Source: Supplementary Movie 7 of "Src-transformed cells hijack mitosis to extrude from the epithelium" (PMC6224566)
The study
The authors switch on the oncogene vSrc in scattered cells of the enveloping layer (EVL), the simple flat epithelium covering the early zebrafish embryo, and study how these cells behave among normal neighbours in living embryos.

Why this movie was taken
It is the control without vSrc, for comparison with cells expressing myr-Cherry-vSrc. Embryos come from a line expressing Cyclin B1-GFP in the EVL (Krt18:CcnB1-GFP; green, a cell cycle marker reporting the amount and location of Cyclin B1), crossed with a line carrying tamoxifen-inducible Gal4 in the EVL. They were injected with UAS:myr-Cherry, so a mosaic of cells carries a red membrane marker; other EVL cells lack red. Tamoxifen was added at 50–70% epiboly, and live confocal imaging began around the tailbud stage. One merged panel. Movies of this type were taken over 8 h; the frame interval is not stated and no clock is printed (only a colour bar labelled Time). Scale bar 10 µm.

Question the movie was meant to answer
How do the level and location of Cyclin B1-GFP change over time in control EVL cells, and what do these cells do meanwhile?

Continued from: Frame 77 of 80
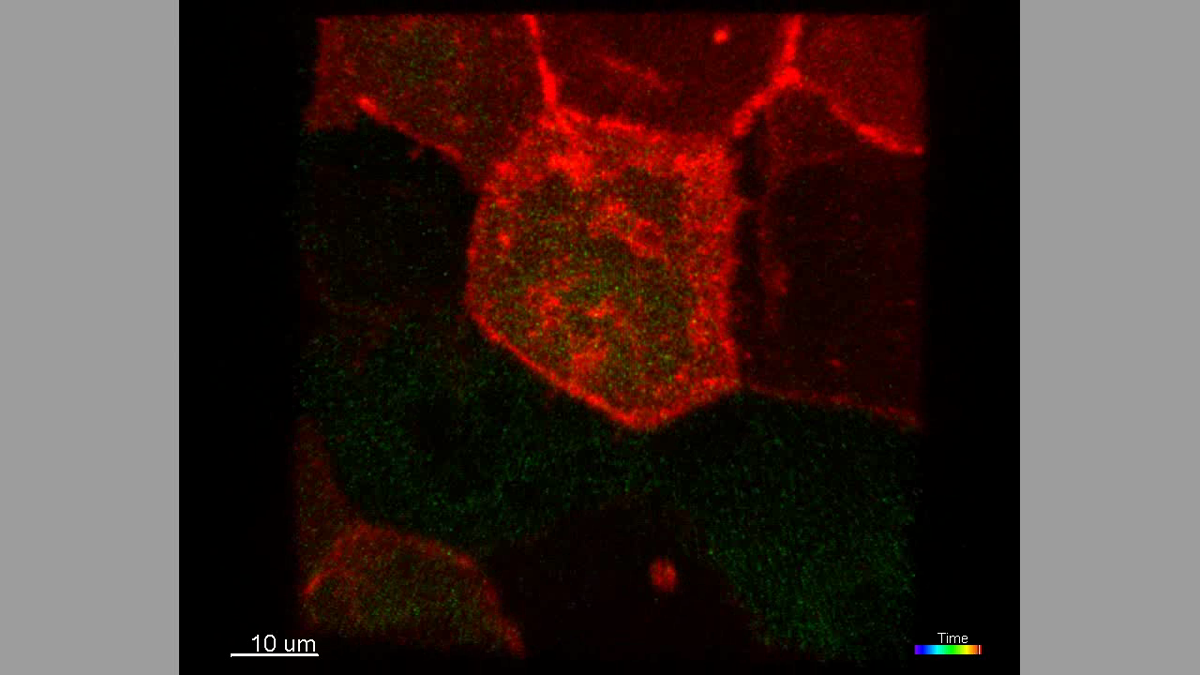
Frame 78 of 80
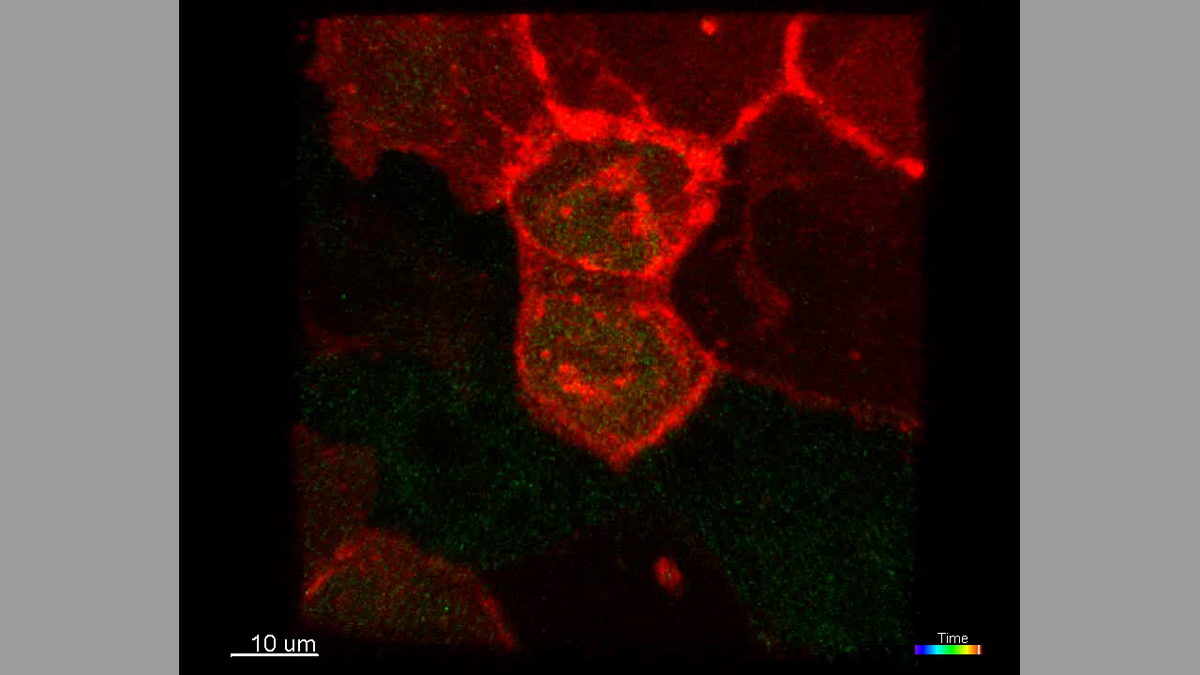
The central Cherry cell is dividing in the plane of the sheet, so its Cyclin B1-GFP import and dispersal did mark mitosis. Within one interval its waist narrows from about 30 to 16 µm and its lower tip moves out about 4 µm, giving two similarly sized lobes. An actomyosin ring probably drives the furrow while polar elongation separates the daughters. Curved myr-Cherry edges face each other across a Cyclin-poor bridge about 3 µm deep, so membrane may already be closing at some depths, but separation looks incomplete.

Both lobes keep faint, diffuse Cyclin B1-GFP, suggesting that reporter destruction is unfinished as the furrow closes. Each also contains Cherry clusters, consistent with endocytic vesicles partitioned with the two centrosomes.

The neighbours follow the constriction: the right cell fills the deeper notch, the left and lower-left cells occupy the vacated side, and no gap opens. The upper-left Cherry cell meanwhile spreads flaps up to about 7 µm over its dark neighbour, and its Cyclin B1 has dwindled to a faint round patch like the one left in the right cell after its probable mitosis, so it is probably re-spreading in early G1.

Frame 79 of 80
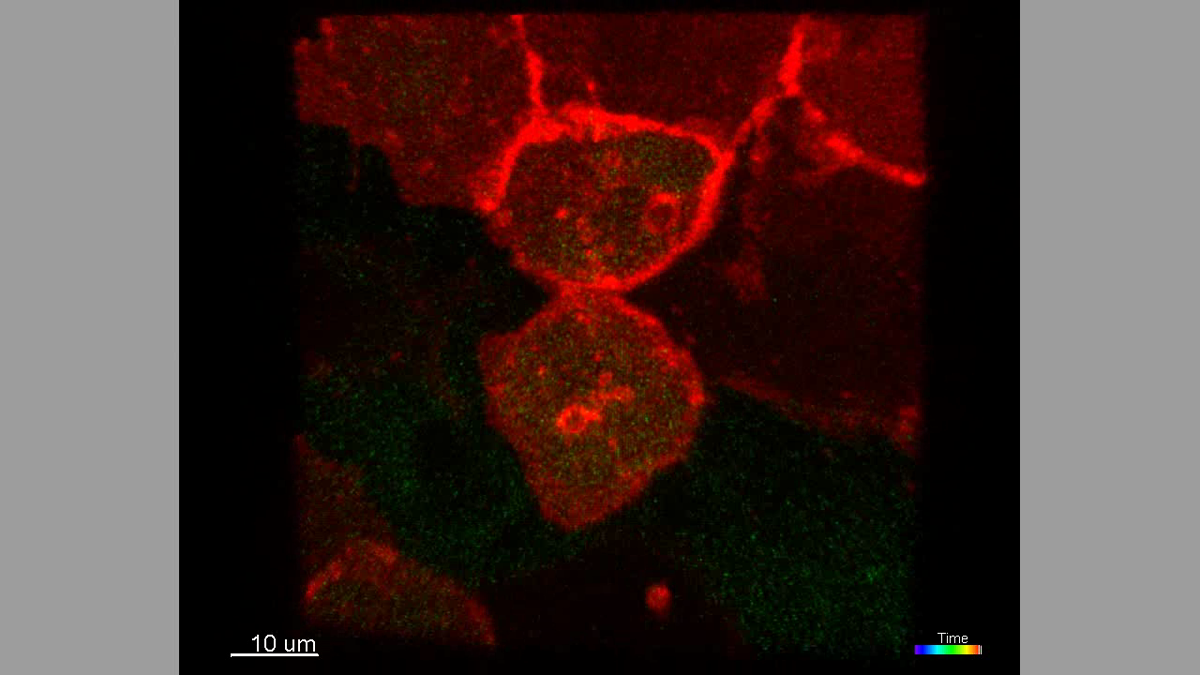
The central Cherry cell is close to completing cytokinesis. Its waist narrows from about 16 to 7–8 µm, and the Cyclin-poor bridge shortens until the two daughters' myr-Cherry membranes almost meet. Continued actomyosin ring constriction explains this, but abscission cannot be judged at this resolution.

The lower daughter is already re-spreading: its bottom margin advances about 7 µm between the GFP-containing neighbours and its left side pushes out about 4 µm, which suggests cortical relaxation and renewed actin-driven spreading away from the furrow. The upper daughter, held between Cherry-lined contacts, changes less.

Both daughters keep faint, diffuse Cyclin B1-GFP with no clear nuclear area, so reporter destruction is probably still incomplete and nuclei may not have re-formed. Each now holds a Cherry ring about 3–4 µm wide, probably a large endosome or macropinosome near the earlier vesicle clusters.

The dark neighbours on either side follow the furrow inward without a visible gap. The upper-left Cherry cell partly withdraws its flaps.

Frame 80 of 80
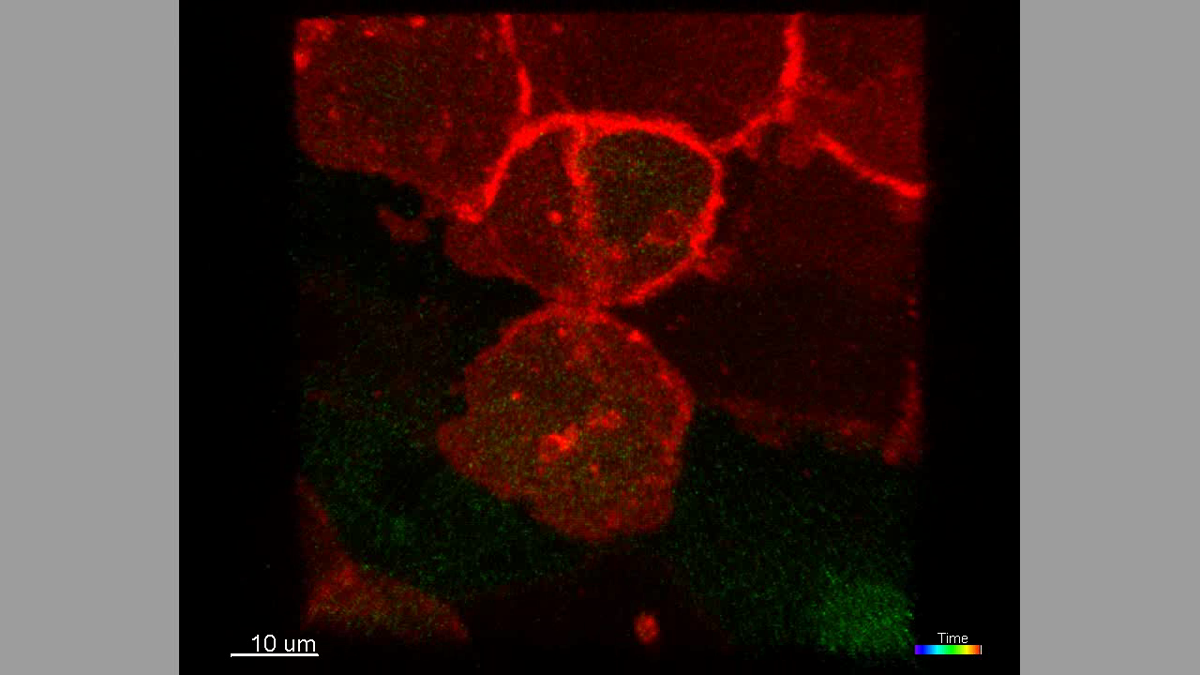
The daughters of the central Cherry cell are returning to interphase-like spreading. The lower one broadens its base and pushes a flap about 4–5 µm out on its left, while the upper one, quiet before, sends flaps of similar size or smaller from both sides. Their narrow contact persists without a gap, so abscission remains unresolved. Diffuse Cyclin B1-GFP with no distinct nucleus remains in both but is falling, by about a third in the lower daughter since frame 78, as expected once APC/C is destroying it. The Cherry rings fade or collapse, as transient endosomes might.

A Cherry edge now crosses the upper daughter, separating a Cyclin-poor left part from a GFP-containing right part. So soon after cytokinesis a second furrow is implausible; an overlapping neighbour's sheet, a deep cell or a fold fits better. The upper-left Cherry cell, now spread broadly, has lost almost all its Cyclin B1.

The unlabelled cell on the lower right abruptly gains a Cyclin B1-GFP patch about 10 µm wide, probably nuclear import at mitotic entry, though the movie ends before this can be tested. Control cells thus raise, relocalise and lose Cyclin B1 around division while staying within the sheet.

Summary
The enveloping layer adds cells by dividing in plane while they stay joined. Over 80 frames (about 6 min each if the movie spans the stated 8 h), its cells run through Cyclin B1 cycles out of step. Cyclin B1-GFP builds in the cytoplasm around a dark nucleus, enters the nucleus, disperses, and falls, probably through APC/C.

The Cherry-lined upper cell imports reporter at frames 31–32, disperses it by 34, furrows from 36 and has two daughters by 39. The central Cherry cell starts with a faint central patch, loses it, re-accumulates cytoplasmic reporter from about frame 30, shows a dark nucleus from about 41, levels off near 61, imports at 74–75, disperses at 76–77, furrows at 78 and has nearly separated daughters by 80. It stays flat and protrusive through interphase and rounds only modestly. Three cropped cells probably divide beyond the field: in the right (frames 16–29), lower (32–45) and upper-left (71–80) cells, an abrupt margin retraction precedes selective loss of Cyclin B1. The left-edge cell (51–60) is less certain. No cell visibly leaves the sheet, although depth is not shown.

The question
The movie answers this largely. The central Cherry cell is followed from low Cyclin B1 through slow cytoplasmic accumulation, nuclear import (74–75), dispersal without overall loss (75–77) and in-plane division (78–80), with reporter then falling. The upper cell repeats import, dispersal and division at frames 31–39. In both, nuclear Cyclin B1 lasts only about two or three frames and leads to division within the layer. Meanwhile the cells extend and retract flaps, contract reversibly and keep their contacts.

Limits remain: reporter is weak in the central cell and still present at frame 80, there is no chromosome marker or depth view, and several cells are cropped. Any difference due to vSrc needs the companion movies.

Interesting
The central cell's flaps keep switching position (frames 11–73), reappear briefly at frame 75 and resume in its daughters at frame 80. They may be the basal protrusions known beneath wild-type EVL neighbours [PMC2700972]. I am confident of the activity, not its depth or purpose. Side views with an F-actin reporter, and Rac inhibition in single cells, would test this.

Neighbours fill the cleavage notch without a visible gap, leaving the central daughters joined by a narrow contact (78–80); the right cell likewise wedges between the upper daughters (39–68). Division may therefore exchange neighbours. A streak of Cyclin B1-GFP stays on the upper daughters' new boundary (about frames 40–50) after most of their cytoplasmic reporter has gone, perhaps trapped near a cytokinetic bridge. I am fairly confident of the geometry and the streak, not its identity. Longer imaging with ZO-1, myosin and midbody reporters would show it.

Cherry-rimmed discs appear in the central cell at frames 69–73, shortly before mitosis, and a Cherry edge crosses its upper daughter at frame 80. Smaller Cyclin-poor round areas also cross the upper cell at frames 16–19, well before it divides, so they need not belong to mitosis. These could be deep cells pressing on the layer, large vacuoles or folds; my confidence is low. Depth sections with nuclear and fluid-uptake markers would distinguish them.

